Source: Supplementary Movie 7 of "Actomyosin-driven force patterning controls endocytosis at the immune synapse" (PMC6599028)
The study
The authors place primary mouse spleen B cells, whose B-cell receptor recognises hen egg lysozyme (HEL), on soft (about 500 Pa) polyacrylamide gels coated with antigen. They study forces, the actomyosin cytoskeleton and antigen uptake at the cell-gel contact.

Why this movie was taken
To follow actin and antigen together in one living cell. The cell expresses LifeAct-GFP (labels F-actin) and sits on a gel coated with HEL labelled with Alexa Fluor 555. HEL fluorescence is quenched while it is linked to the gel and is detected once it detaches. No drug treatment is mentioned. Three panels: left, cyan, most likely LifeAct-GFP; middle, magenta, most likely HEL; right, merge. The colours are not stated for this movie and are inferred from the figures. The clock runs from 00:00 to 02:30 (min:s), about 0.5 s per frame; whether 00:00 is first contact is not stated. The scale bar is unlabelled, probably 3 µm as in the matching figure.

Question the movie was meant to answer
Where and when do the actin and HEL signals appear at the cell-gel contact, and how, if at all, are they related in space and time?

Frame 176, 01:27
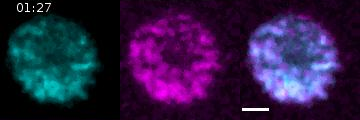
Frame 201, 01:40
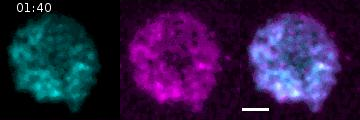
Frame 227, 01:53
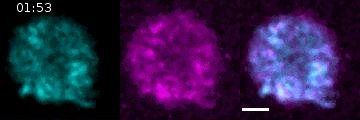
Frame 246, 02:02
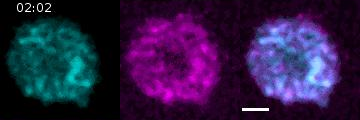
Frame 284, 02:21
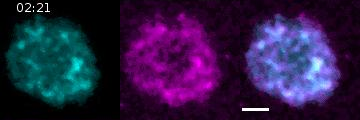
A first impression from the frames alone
A compact HEL spot lights up at the tip of the retracting finger, where little actin remains. Seen: at 01:47-01:53 HEL weakens toward the finger's actin-rich tip. At 01:55 (frame 232) a sharp HEL spot sits at the far end of the fading finger, beyond the rounded margin, with only faint LifeAct. It is not evident at 02:00. The notes miss it, and it reverses the earlier pattern of actin-rich, HEL-poor tips. Inference: a receptor-antigen bond pulled during retraction may have broken free from the gel there, giving a release event far from pre-existing detached HEL. Gathering is therefore a weaker alternative than in the main contact. Other readings are a membrane fragment carrying HEL left behind, or a drifting particle.

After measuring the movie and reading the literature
One-frame spot at cell finger: probably a particle
A bright antigen-coloured spot sits at the tip of a shrinking finger of one B cell in a single frame out of 301, and because a bright object drifted past the same cell about 22 seconds earlier, floating debris is more likely than antigen torn from the gel, though the movie cannot prove it.

When a B cell pulls in a finger, antigen bound at its tip might be torn from the gel. HEL here becomes visible only once detached, so a bright HEL spot at the tip of a withdrawing finger would be an appealing sign of it.

What cannot be shown comes first. Telling a release from a passing particle needs a membrane dye, a force reading or other focal planes; none exist here. There is one event, in one frame of 301, at one finger of one cell. The other HEL movie steps 5 s and cannot test it.

The spot itself is there. In frame 232 a patch about 0.7 um wide, six times background, lies on the end of the lower-right finger, with faint LifeAct. Before that, HEL did decline toward the actin-rich tip. But the same place reads 56, 198 and 58 in successive frames. The tip had stood there for about 3 s with no build-up of HEL, and moved off in the next frame. Nothing stayed on the gel. A bright rim further in at frame 233 is not outside the range for that rim.

Ranking all 301 frames by one-frame HEL rise gives four outliers: 185, 187, 188 and 232. The first three are a streaked bright object, twice clear of the cell and once against its upper-left edge, without matching actin. With weaker signals at the panel edge it can be followed in 5 of 6 frames from 183 to 188. Bright debris therefore did drift past this cell 22 s before. The finger-tip spot has nearly the same integrated signal as one of these sightings.

Several measurements cut the other way. No approach or exit of the spot was found in the frames around it, whereas the earlier object was tracked. A randomly placed particle would land at a protrusion tip only about 2% of the time, about 8% for at least one of four, although the spot was picked because it was at a finger. Movie 6 has no off-cell particles.

I therefore hold a passing particle as most likely, at about 65% rather than the 75% I first gave; that is an inference. A shed membrane bit (17%) or rupture of an antigen link (8%) stays open. Antigen kept by the cell should remain on the tip, and freed antigen should blur.

The paper describes HEL clusters coinciding with actin patches, mainly central, lasting seconds. Neither it nor the nearest papers opened describe this event in the passages read. One ambiguous frame establishes nothing new; one-frame HEL outliers should be masked before such events are counted.

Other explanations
1. HEL-bearing membrane bit or vesicle shed from the tip and carried off within about 0.5 s: about 17%. For: position (about 2% by chance), tip withdraws next frame, no approach track. Against: no HEL build-up at the tip, no LifeAct rise, nothing left behind. Needs a membrane dye: not available.
2. Mechanical rupture of a receptor-HEL-gel link (first reader): about 8%. Same positional support. Against: HEL kept by the cell should stay on the tip, and it does not; HEL freed into solution should spread within one exposure (inference). Needs a force reading or myosin inhibition in the same assay: not available.
3. HEL cluster pulled inward: about 5%. For: frame 233 rim 1.5-2 um inward reads 150-160 and rises by 49, above the 90th percentile (41) of per-frame rim maxima. Against: below the 99th (56), and local maxima in frames 231-236 are 155, 146, 175, 144, 173, 136.
4. Camera or codec artefact: about 5%. A single hot pixel is excluded (58 px area, in both panels); raw data were not available.

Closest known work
PMC6599028 (source; opened by keyword) is nearest: HEL clusters appear with actin patches, mainly central. Same: assay and HEL signal. Differs: here one frame, at the periphery, no actin patch. PMC6917489 (opened by keyword): B cells extract antigen at Arp2/3 actin foci; filopodia lie at the periphery; no HEL flash at filopodial tips in passages read. PMC12107191 (opened by keyword): DNA tension sensors; forces depend on antigen mobility; no retracting-finger release in passages read. PMC7617726, PMC11473597, PMC9926842 (openings only): migrasomes on retraction fibres; there vesicles form on fibres and are left by the cell, here nothing stays. What is left as new: nothing established, only one unexplained frame.

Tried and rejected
Build-up or travel along the finger: none. Inward transfer in frame 233: within the upper range of rim fluctuation. Whole-cell intensity jump: cell-mean HEL 110.4 in frame 233 and 108.4-112.4 throughout frames 228-238, no flash. Repeat at other fingers: none in 293 frames scored. Faint approach track: none. A list of objects beyond an actin mask was swamped by the upper HEL rim, which extends beyond actin, and was not used. The largest one-frame rises in Movie 6 are inside the cell and do not bear on this. My first report said the earlier object was absent in frame 186; the matched filter finds a weak signal at the panel edge there, so that was corrected.

